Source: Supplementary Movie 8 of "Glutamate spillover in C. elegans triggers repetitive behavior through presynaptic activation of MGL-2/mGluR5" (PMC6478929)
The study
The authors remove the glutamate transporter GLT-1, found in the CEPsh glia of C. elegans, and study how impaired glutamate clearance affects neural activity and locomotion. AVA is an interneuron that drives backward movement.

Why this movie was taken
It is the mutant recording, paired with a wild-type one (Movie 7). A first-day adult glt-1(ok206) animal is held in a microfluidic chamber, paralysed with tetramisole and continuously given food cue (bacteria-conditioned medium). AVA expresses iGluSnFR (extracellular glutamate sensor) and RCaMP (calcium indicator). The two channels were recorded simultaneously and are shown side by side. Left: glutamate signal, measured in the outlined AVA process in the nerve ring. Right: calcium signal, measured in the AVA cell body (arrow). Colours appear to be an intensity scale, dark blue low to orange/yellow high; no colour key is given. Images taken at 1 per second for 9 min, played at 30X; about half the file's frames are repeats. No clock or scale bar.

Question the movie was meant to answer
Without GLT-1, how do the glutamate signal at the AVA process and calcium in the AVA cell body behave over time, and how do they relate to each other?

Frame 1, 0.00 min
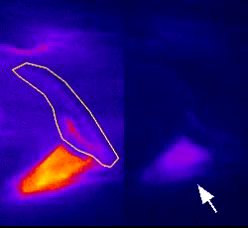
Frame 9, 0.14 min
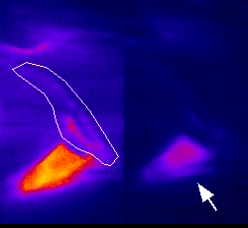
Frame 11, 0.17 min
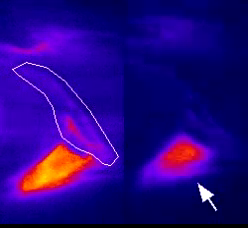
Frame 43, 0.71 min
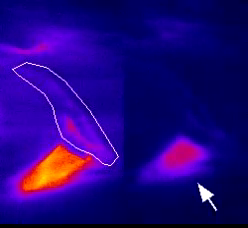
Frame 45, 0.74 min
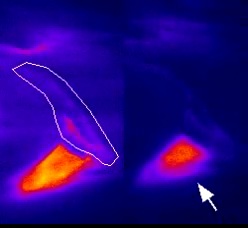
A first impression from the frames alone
Without GLT-1, AVA switches fully on and off fourteen times, with a glutamate signal bracketing each calcium state. Seen in frames and notes: soma RCaMP alternates between high and low states about 14 times. iGluSnFR in the process rises with or just before each calcium jump (about 2% at the first, 4-7% later) and falls about 2 s before soma calcium. Inference: partner neurons drive AVA in repeated bouts, and impaired uptake may favour re-triggering. The notes describe one long state in the paired wild-type recording, so the repeated full switching is the candidate mutant difference. Each genotype is represented by only one animal here, and immobilized worms can also show repeated AVA bouts.

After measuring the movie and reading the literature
Worm reversal neuron cycles on and off repeatedly
In one worm lacking a glial glutamate pump, a neuron that drives backward movement switched on and off fourteen times in nine minutes, each time just after a local glutamate signal changed, which the source paper already reports; the one wild-type worm shown also had repeated glutamate dips, but too brief or shallow to switch its neuron off.

First, what cannot be tested: each genotype is one animal, so the movies cannot show that losing the glial transporter GLT-1 causes the cycling, and the images in the supplementary Word file could not be opened.

AVA drives backward movement. In the glt-1 animal its calcium rises 14 times and falls 14 times, about every 36 s. Glutamate at its process changes in the matching direction at 28 of 28 transitions, each outside the spread of 113 event-free windows. It comes first in 28 of 28, by a median of 1.6 frames at rises and 2.1 at falls, although timing of the first rise depends on the region measured. The first reader's observation is right, except that 'fully off' is strong: most resets reach 80-90%. Much of the glutamate signal is diffuse, spreading outside the outline, and green cell-body light moves slightly too; still, the process exceeds its surroundings at 28 of 28 steps, and motion is about half a pixel or less.

Wild type is not simply quiet. Its single calcium state contains nine glutamate dips, all above pre-onset noise, while calcium falls only 9-43%. Fall-to-rise gaps last 2-5 frames in 9 of 9 wild-type dips and 8-26 in 13 of 13 mutant gaps. Brief gaps would leave calcium too little time to fall. A lagging filter fitted to wild type supports that moderately (plateau R2 0.69), but mutant kinetics predict wild-type calcium poorly there (R2 0.25), too deep in 8 of 9 dips. So something else, such as a second input, holding by AVA, or a sensor difference, may also keep calcium up.

I conclude that rhythmic glutamate input followed by AVA is the best explanation. Order is seen; causation is inferred. A co-active network reporting both signals remains possible. The genotype link rests on the paper: 22 mutant and 20 wild-type traces, a 0.04 Hz peak, and suppression by loss of the receptor MGL-2. Spillover and MGL-2 are untested here.

The paper already reports the phenomenon and cites this movie. Fig. 4b plots it; Fig. 4a shows brief wild-type glutamate spikes; the peer-review file shows eight further glt-1 rows, most of them cycling by eye; Fig. 7 gives the model. Frequencies were computed from calcium alone. AVA bistability in trapped worms is described elsewhere.

What may be left is narrow: glutamate gap length by genotype. It fails if gaps in the other wild-type recordings are as long as the mutant's.

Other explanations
1. Bleed-through, motion or lamp change: 0.03-0.05. For: ring, background and green soma move in the same direction. Against: green leads red in 28/28; wild-type glutamate transient at frame 176 without calcium; ROI exceeds ring in 28/28. 2. Ordinary repeated AVA bouts in a trapped animal, independent of genotype: 0.2 for this animal. For: AVA is called bistable in tetramisole-treated trapped worms; wild-type glutamate also cycles; a reviewer called the WT/mutant example traces not typical. Against: cohort statistics. 3. Glutamate reports a co-active premotor network (RIM, AIB, electrical partners) rather than driving AVA: 0.3, overlaps the best explanation. For: lead only 1-2 frames at 1 frame/s, RCaMP is slow, process RCaMP leads soma too. Against: wild-type glutamate climbs from about frame 263, calcium jumps at 269. 4. Wild-type AVA, or a second input, holds calcium through glutamate gaps: 0.3, raised after a check. For: wild-type calcium falls less than mutant kinetics predict in 8 of 9 dips. Against: a different decay constant, sensor level or normalisation does as well (wild-type fit R2 0.69 in plateau).

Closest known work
PMC6478929 (opened; the source and nearest): same phenomenon and movie, in larger cohorts with mgl-2 and egl-30 genetics. Left over: 1-2 frame lead at each event, and short wild-type glutamate gaps, visible but not measured in the passages I read. PMC8570696 (passages opened): RIM glutamate and tyramine lengthen reversals; behaviour, no AVA glutamate imaging in the passages. PMC13661047 (passages opened): AVA bistable in tetramisole-treated trapped worms; calcium only, no glt-1. PMC7255799 (abstract only): iGluSnFR competes with transporters, so sensor decay in a transporter mutant needs caution. PMC5705214 (abstract only): ASH/AWC release, not AVA cycling.

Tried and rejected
Frame repetition: none detectable as alternating frames. Whole-image registration was pinned by the drawn outline, so uninformative; soma centroid used instead. My first reading, that mutant kinetics predict wild-type calcium (R2 0.85), was withdrawn: within the plateau R2 is 0.25. Half-height gap counts found only 7 of 9 wild-type dips and fragment at thresholds of 0.7-0.8, where wild-type gaps reach 6-8 frames and mutant runs vary 1-28; the threshold-free gaps (2-5 versus 8-26) do not overlap. High-state length versus preceding gap: r = 0.13, no memory detected in 13 pairs.

